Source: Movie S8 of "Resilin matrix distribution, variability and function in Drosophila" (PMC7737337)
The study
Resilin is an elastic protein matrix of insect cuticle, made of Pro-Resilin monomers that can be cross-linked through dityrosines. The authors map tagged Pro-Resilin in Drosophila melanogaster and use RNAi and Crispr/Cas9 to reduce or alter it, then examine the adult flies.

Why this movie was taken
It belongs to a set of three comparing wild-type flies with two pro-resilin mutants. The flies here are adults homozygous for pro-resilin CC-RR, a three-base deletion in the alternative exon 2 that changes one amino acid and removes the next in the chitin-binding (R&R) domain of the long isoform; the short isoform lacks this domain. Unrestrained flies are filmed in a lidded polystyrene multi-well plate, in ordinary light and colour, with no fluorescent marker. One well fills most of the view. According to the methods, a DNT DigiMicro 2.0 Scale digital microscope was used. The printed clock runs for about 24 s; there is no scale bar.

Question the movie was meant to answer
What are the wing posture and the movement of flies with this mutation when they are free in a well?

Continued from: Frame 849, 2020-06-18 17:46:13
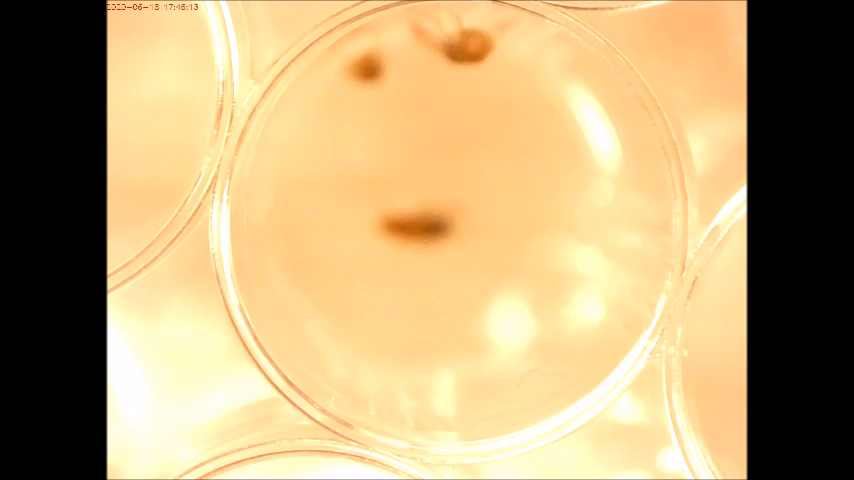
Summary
Resilin is a rubber-like matrix that could help the wing hinge return to its folded rest position and leg joints to recoil. *Drosophila* resilin binds chitin through its R&R domain (PMC10743668), so the CC-RR change probably weakens the long isoform's anchorage. Legs worked throughout in the most active fly. It turned at 17:45:50, walked around the wall (17:45:51–57) with a burst near 15 mm/s at 17:45:54, passed its neighbour a second time (17:45:57–58), stood working its forelegs for over six seconds (17:45:59–17:46:05), ran about nine body lengths (17:46:05–09), then pitched and moved along the wall out of focus, nearly halting by 17:46:11. These speeds, assuming a 2.5 mm body, lie within the walking range of wild-type flies (PMC3545443). The neighbour kept its foothold, but from 17:46:00 it repeatedly tipped its abdomen and moved a wing or legs on a nearly still thorax. The mid-well fly only tilted slightly. No fly was seen to take off or beat its wings. The walker's blades often lay off the abdomen, even at rest, suggesting a hinge rest position that is not fully folded.

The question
Movement is clear for one fly: it walks, turns and holds a steep wall, with no flight or definite jump seen, though without a stimulus this does not show inability. Wing posture is abnormal in that fly. The best evidence is at 17:45:55–56, when a narrow blade lies along the back and a broad one hangs on the leg side, with the abdomen between them; and the stand, when a blade stays angled off the abdomen. In the study's wild-type movie the sharply focused flies show the two wings stacked as one blade along the abdomen, while in the CC-ATG movie they diverge on both sides. The walker resembles the mutants more. Loss of Pro-Resilin is known to give held-down wings (PMC9539844), and this posture fits, but it is not fully constant: at 17:46:08 a broad blade lies opposite the legs and around 17:46:09 the wings look nearly folded. The neighbour's wing often lies off its abdomen but moves, and the mid-well fly is too defocused.

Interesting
1. Flies in one well differ greatly in activity: one circles, two stay put. This could be chance, sex, age, injury or variable penetrance; one short movie cannot tell, so confidence in a genetic cause is low. Track many sexed, age-matched mutants and controls individually.

2. The stationary neighbour shows its wing in pulses as short as about 0.1 s while its thorax hardly moves. Hind-leg grooming or hinge muscles could do this; either would mean the misplaced wing is not locked. Confidence is moderate that the wing moves, low for the cause. Film at higher speed from above and from the side. The walker's wall-following, by contrast, is normal for flies, including blind ones (PMC3468593).

3. Walking seems intact while the wings look misplaced, so hinges may need chitin-anchored resilin more than walking joints do. In line with this, a 69% drop in leg resilin changed leg folding angles only subtly in another study (PMC13310938). The short isoform, or other cuticle proteins, might suffice in legs. Confidence is moderate for the difference, low for the mechanism. Measure hinge angle from fixed top and side views, leg kinematics, and jump and flight after a standard stimulus, then try isoform-specific rescue.

